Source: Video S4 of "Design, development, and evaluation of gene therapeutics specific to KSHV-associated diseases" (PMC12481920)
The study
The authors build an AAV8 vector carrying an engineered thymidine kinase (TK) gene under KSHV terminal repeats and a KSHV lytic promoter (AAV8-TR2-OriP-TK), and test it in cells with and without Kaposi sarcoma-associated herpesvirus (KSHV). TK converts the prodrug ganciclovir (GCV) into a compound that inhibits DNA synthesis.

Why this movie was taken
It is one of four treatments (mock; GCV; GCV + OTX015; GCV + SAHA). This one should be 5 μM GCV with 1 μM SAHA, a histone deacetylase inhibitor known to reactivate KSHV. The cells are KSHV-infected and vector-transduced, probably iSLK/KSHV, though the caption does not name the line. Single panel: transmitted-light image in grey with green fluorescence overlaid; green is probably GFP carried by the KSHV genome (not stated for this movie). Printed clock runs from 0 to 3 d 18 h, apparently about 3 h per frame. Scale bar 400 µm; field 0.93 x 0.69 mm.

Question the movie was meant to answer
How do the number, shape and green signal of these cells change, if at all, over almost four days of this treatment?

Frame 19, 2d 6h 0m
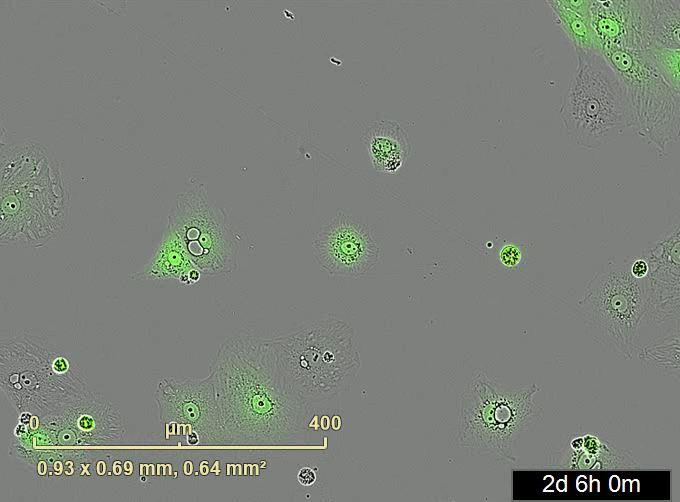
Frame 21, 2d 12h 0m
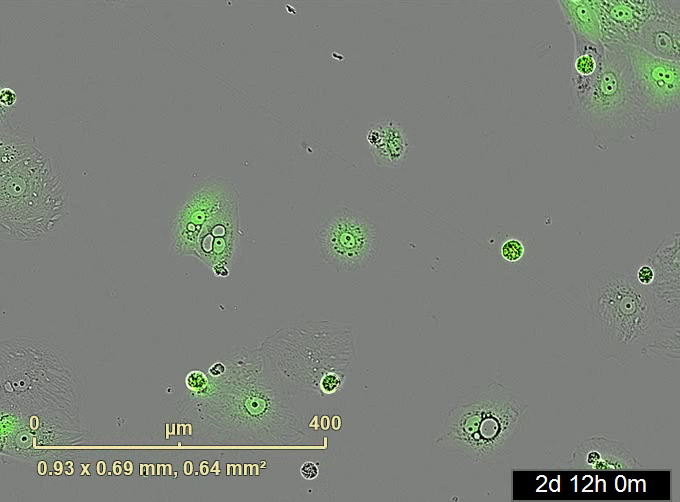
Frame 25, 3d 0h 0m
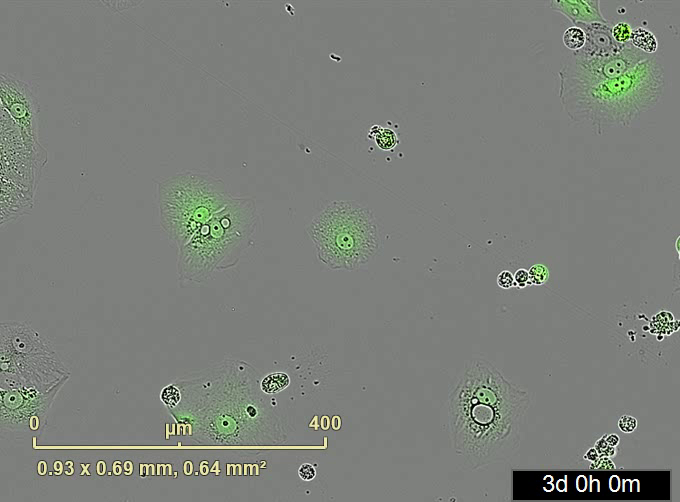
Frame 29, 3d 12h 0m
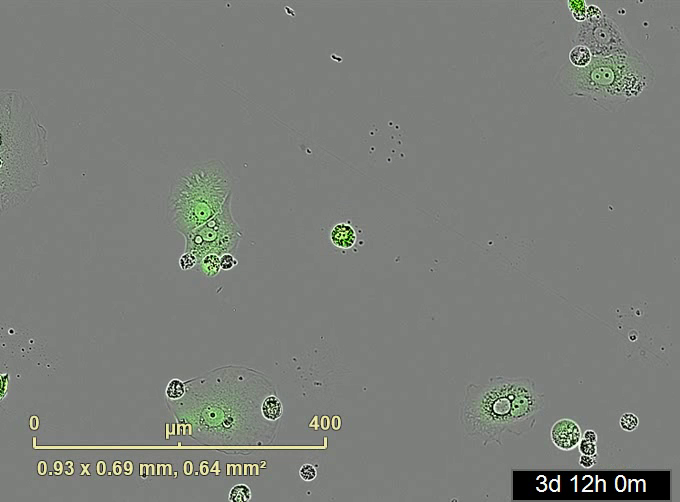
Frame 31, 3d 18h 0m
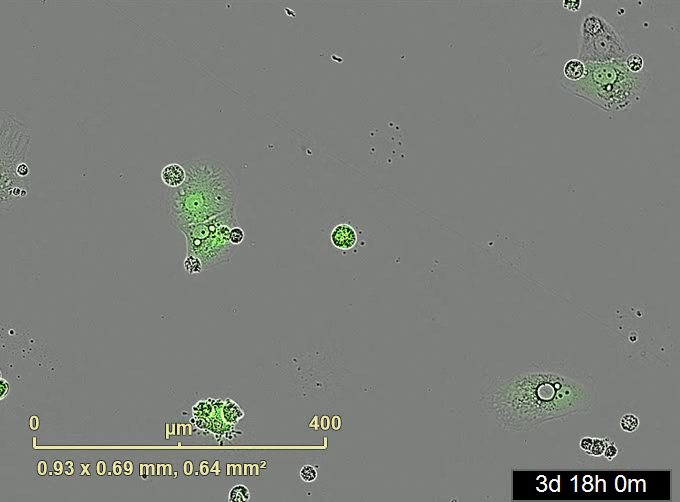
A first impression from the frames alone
A small GFP-holding dead body moves steadily toward the nucleus of a living cell, which later collapses. Frames: a dense, GFP-edged body starts near the cell's upper margin at 2d 15h. It lies closer to the nucleus at 2d 21h and is beside it by 3d 9h to 3d 15h. By eye, the separation falls from about 70 to about 25 µm. The body stays compact with little halo. Two larger granular corpses at the margins do not make this journey. The cell collapses by 3d 18h. Knowledge: phagosomes move inward toward the nucleus, and non-professional cells can engulf apoptotic bodies. Inference: this may be size-selective efferocytosis. If the corpse carried phosphorylated GCV or virus, it could be a route of bystander killing. Surface carriage by retrograde flow would look similar in this projection, and one death afterwards does not show cause.

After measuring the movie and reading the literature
Dead-cell fragment moves toward a living cell's nucleus
In one tumour cell in a culture being killed by a suicide gene and its drug, a small dead fragment moved from the cell's edge to its nucleus, most likely because the cell had swallowed it, but no test showed that the fragment was inside or that it caused the cell's later death.

No z-section, membrane label, pH probe or engulfment blocker exists for these movies, so neither internalisation nor a cause of death can be tested. What follows is one event in one cell.

A broad GFP-positive cell in the GCV+SAHA movie has a small, haloed dead fragment on its upper edge at 2 d 12 h, beside a newly rounded neighbour. In the next 3 h its halo falls by more than half. It then travels from 69 to 23 µm from the nucleolus by 3 d 9 h and stays there. This is its own motion: nucleus movement alone would have widened the gap to 79 µm. A corpse on bare plastic is still throughout. Of three fully visible bodies on this cell, only this one makes the journey; two large corpses keep full halos at the margin.

Engulfment and inward transport explain this best, about 70%. Carriage on the surface, or a cup that did not close, is the main rival at about 25%. Bodies that rode on a neighbouring cell earlier kept their halos and ended at its margin, which favours engulfment. Several measurements are less helpful. Some halo remains. The green surround is already present before the halo falls. The dark centre cannot show where the GFP is, since dark pixels in the cell's own nucleus also lose green in this display. So 'GFP-holding' is unproven, and so is its opposite.

One measured event in each of two sister movies looks alike. With GCV+OTX015 a haloed fragment at a cell edge becomes a low-halo green-rimmed spot inside. With GCV alone a large corpse becomes a granular heap beside the nucleus. Both were chosen by eye; a third candidate failed the halo measure. The large corpse speaks against size selection. In mock, the one corpse followed was not taken up, too few to mean absence.

The host collapses 27 h after the halo loss. The other two eating cells are alive at 24 and 15 h, and at least two cells here round up with no visible body. All cells share a toxic treatment, so this death has no assignable cause.

The paper reports no corpse uptake in the passages and figures examined; its supplement draws gap-junction transfer. Phagocytosis of metabolite-laden vesicles as a TK/GCV bystander route is already in print, as is uptake by epithelial cells. What remains is a likely instance of a known behaviour in KSHV-infected cells under this vector. Labelled TK-positive corpses on TK-negative cells, with a pH dye and confocal stacks, would decide it.

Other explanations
1. Surface carriage by retrograde flow, or a dent or cup that never closed: about 25%. For: one projection cannot separate it; net speed up to about 12 µm/h fits both; halo not fully lost; green surround present before halo loss. Against: earlier surface bodies on a neighbouring cell kept full halos (0.14-0.22) and ended at its margin; the two large corpses on the same cell were not carried in. Those corpses are bigger, so they are imperfect controls.
2. Body formed inside the host (vacuole or own debris): about 3%. Against: haloed and on or outside the edge in frame 21, beside a newly rounded dead cell.
3. Drift, nucleus motion or mistaken identity in frames 22-30: about 2%. Against: stationary corpse; decomposition of motion; only one such body followed. Identity before frame 21 is insecure (66 µm jump).
4. Death from direct TK/GCV/SAHA toxicity, unrelated to the body: the default account of the collapse; one death cannot separate them.

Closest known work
Nearest: PMC6255103 (opened, passages), a review: vesicles carrying GCV metabolite from dying HSV-TK cells are phagocytosed by untransfected cells and kill them. Same: the proposed route. Different: here all cells get the same treatment, and killing by uptake is not shown. What is left as new: one (with sister movies, three) uptake-like events seen over time in KSHV-infected, TK-vector-treated cells.
PMC10356898 (opened, passages): RPE1 epithelial cells take up apoptotic bodies through dorsal cups; no suicide gene or KSHV.
PMC5719076 (opened, passages): 3 µm phagosomes in macrophages go persistently to the nucleus at about 2.3 µm/min; macrophages and beads, and far faster than the net rate here.
PMC3344932 (opened, passages): fibroblasts engulf apoptotic HPV-positive cells, with viral DNA transfer; 12-15% of cells; not KSHV.
PMC5142513, PMC3701623 (abstract only): nanotube and gap-junction bystander routes.
One search for KSHV-infected cells engulfing apoptotic cells gave no match.

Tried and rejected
Nucleus motion or drift as the cause of the approach: rejected. 
My first reading that the body is GFP-free and ringed by host GFP from frame 22: withdrawn. Dark pixels lose green in this display, and the green surround is already measurable at frame 21. So whether the green is in the corpse or the host is undecided. 
Size selection: not upheld. Death caused by uptake: not shown. 
Large corpse in GCV+OTX015: looked engulfed, failed the halo measure, not counted. 
Possible second uptake in the main movie: a corpse at the margin of a vacuolated cell (frames 21-22) is gone at 23 and a granular patch lies near the nucleus; seen only by eye, not measured, not counted; later corpses on that cell keep their halos. 
Corpse and cell near the top: overlap unresolved, cell dies, not counted. 
Mock: one corpse followed frames 6-12 keeps its halo at cell edges.

